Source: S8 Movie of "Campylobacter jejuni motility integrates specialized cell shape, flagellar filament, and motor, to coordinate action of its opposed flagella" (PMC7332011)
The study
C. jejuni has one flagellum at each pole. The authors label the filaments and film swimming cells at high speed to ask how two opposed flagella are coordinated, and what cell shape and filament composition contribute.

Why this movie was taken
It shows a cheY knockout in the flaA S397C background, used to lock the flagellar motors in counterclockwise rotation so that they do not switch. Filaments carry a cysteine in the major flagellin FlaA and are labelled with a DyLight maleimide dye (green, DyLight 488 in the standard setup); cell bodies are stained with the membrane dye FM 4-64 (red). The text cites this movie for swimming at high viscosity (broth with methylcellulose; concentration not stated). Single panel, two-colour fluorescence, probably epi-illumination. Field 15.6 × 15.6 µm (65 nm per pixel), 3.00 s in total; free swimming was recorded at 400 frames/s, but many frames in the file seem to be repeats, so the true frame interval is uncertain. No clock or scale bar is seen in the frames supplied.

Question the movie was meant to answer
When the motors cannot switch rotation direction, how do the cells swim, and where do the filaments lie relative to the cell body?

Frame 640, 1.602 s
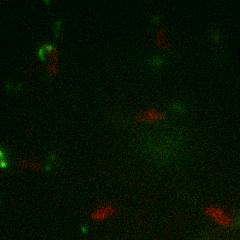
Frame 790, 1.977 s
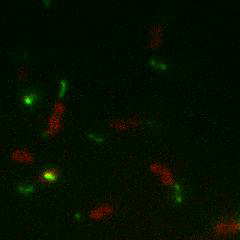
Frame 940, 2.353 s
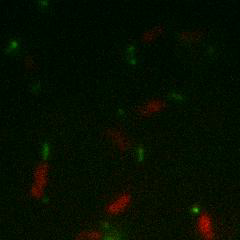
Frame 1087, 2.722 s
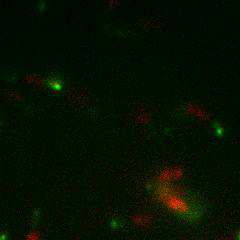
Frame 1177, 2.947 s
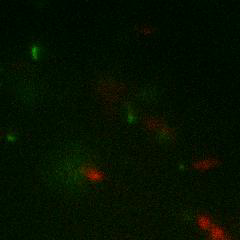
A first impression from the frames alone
A trailing filament that keeps a rod-like, axis-aligned form for about a second while its cell swims. In the frames: in nearly every sampled frame from about 1.7 to 2.7 s the trailing FlaA of this cell is a short bar of roughly 1 µm lying almost in line with the body, at most slightly tilted or hooked. The cell advances steadily at about 11 µm/s. Trailing filaments on other swimmers at the same sampling switch between crosswise bar, compact spot, hook and paired lobes. Established: a normal helical filament with a spinning motor should change its projection unless sampling is in step with it. Inference: this filament may be in a different helical form (straighter or smaller diameter), may differ in FlaA/FlaB composition or length, or may barely rotate. A straight filament would give little thrust, so what propels the cell is unexplained. The faint FlaA at its leading pole makes this odder, because an extended counterclockwise front filament should oppose the motion. Earlier notes called this unequal thrust but did not point out the constant shape.

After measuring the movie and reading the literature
One swimming cell trails a straight-looking flagellar filament
In this movie one bacterium of four measured swims for about a second with a rear filament that stays in line with its body and looks straight instead of corkscrew-shaped, a rare form the authors had already described.

What was not shown comes first. I could not show that this filament rotates: a hint near 92-100 Hz failed a second test. Its flagellin content and the source of thrust were not tested. The finding is one cell, 1 of 4 measured, chosen by hand.

Campylobacter jejuni swims with corkscrew filaments, and a short labelled piece seen from the side normally swings between a crosswise bar, a hook and a spot. In one cheY cell the rear label instead stays a rod about 1.05 µm long in line with the body from 1.71 to 2.66 s, apart from four frames disturbed by a bright passing filament. Its axial order is 0.95, against 0.03, 0.19 and 0.18 for three neighbours measured by the same code. The neighbours show that this sampling can see filaments swing. One limit remains: only every second file frame was available.

Is it straight, or just fixed in direction? The rod's centre line bends by only about 0.2 pixel, but so does one neighbour's, so that measure alone does not settle it. A simulated helix at the published 44 degrees would bend about four times more and spread over 13-24 degrees. A helix of 100 nm radius would match the order and aspect ratio but not the bend. I therefore call it straight or nearly so, at about 0.75.

The best match is in the source paper. One straight filament in its S20 movie measures almost the same: order 0.93, aspect 3.05, 16.3 by 5.2 pixels. The caption says such filaments are straight and rotating in all-FlaA cells and rare in the wild-type background. The other movies were only sampled, without an exhaustive count.

Why it is straight is open. Fig 5B shows that flow can pull an all-FlaA filament nearly straight, but drag from swimming did not straighten neighbours at similar or higher speed. The rod rocks at about 14 Hz, like the body, so a stalled straight filament remains possible.

The cell goes at about 11 µm/s; two neighbours go at 11.7 and 12.2 and a third at 53. A faint spot lies ahead of the front pole. The authors already call swimming with two unwrapped filaments a mystery. Thrust from the helical body or an unlabelled FlaB base is inference. In H. suis a cell can move with a resting rear bundle.

Verdict: real in the pixels; a new example, in one cheY cell with native flaB, of a rare form that the source paper already describes.

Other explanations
1. Paralysed or barely turning straight filament: no fast rotation proven, and it rocks at the body's frequency. An ordinary stalled 44 deg helix is disfavoured, as body rolling should show its curve. About 0.35, overlapping with the straight shape.
2. FlaA stretched straight by drag: Fig 5B shows an all-FlaA filament nearly straight under flow, and WT filaments also stretch about 30%. Against: ctrlA and ctrlB at 11.7-12.2 µm/s and ctrlC at 53 µm/s are not straightened. About 0.15; this is a cause of straightness, not an alternative shape.
3. Narrow helix, radius up to about 50-100 nm: order and aspect fit, bend does not fit well. About 0.15.
4. Sampling in step with rotation: controls cycle at the same sampling and a simulated helix would still look bent at every phase. About 0.05.
5. Focus or codec smear: the bar dims and sharpens but keeps its shape. Under 0.03.
6. Carried by flow: ctrlB moves the opposite way in overlapping seconds. Under 0.05.

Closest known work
Nearest: PMC7332011 (opened), the source. Same: straight rear filament, S20. Different: S20 is all-FlaA; WT cases are stated as rare but were not found shown or measured. Left as new: one example, with measurements, in a cheY cell with native flaB, and its speed.
PMC6158295 (opened, H. suis): a cell moves with a wrapped active bundle while the extended lagging bundle rests for 0.17 s; there it is a bundle, and the wrapped leader is clear.
PMC6299084 (opened, S. putrefaciens): the basal flagellin changes helix shape and stability; no straight swimming filament in the passages read.
PMC6802091 (abstract only): Kurthia curved functional filament close to uniform L-state.

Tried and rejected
Rotation from 92-100 Hz wobble: above a flat noise floor, failed the lag test. Centre-line residual as stand-alone proof of straightness: does not separate target from ctrlA. Axial order and aspect as proof of zero helix radius: a 100 nm helix gives nearly the same. My earlier statement that stretching could hardly straighten FlaA was wrong: Fig 5B shows it nearly straight under flow. First script failed. The upper S20 cell wraps and unwraps, order 0.22-0.68, so it is not a straight-filament match. Frame repeats: none among kept frames. Wrapped leading filament: not seen in the average, label too weak to exclude.

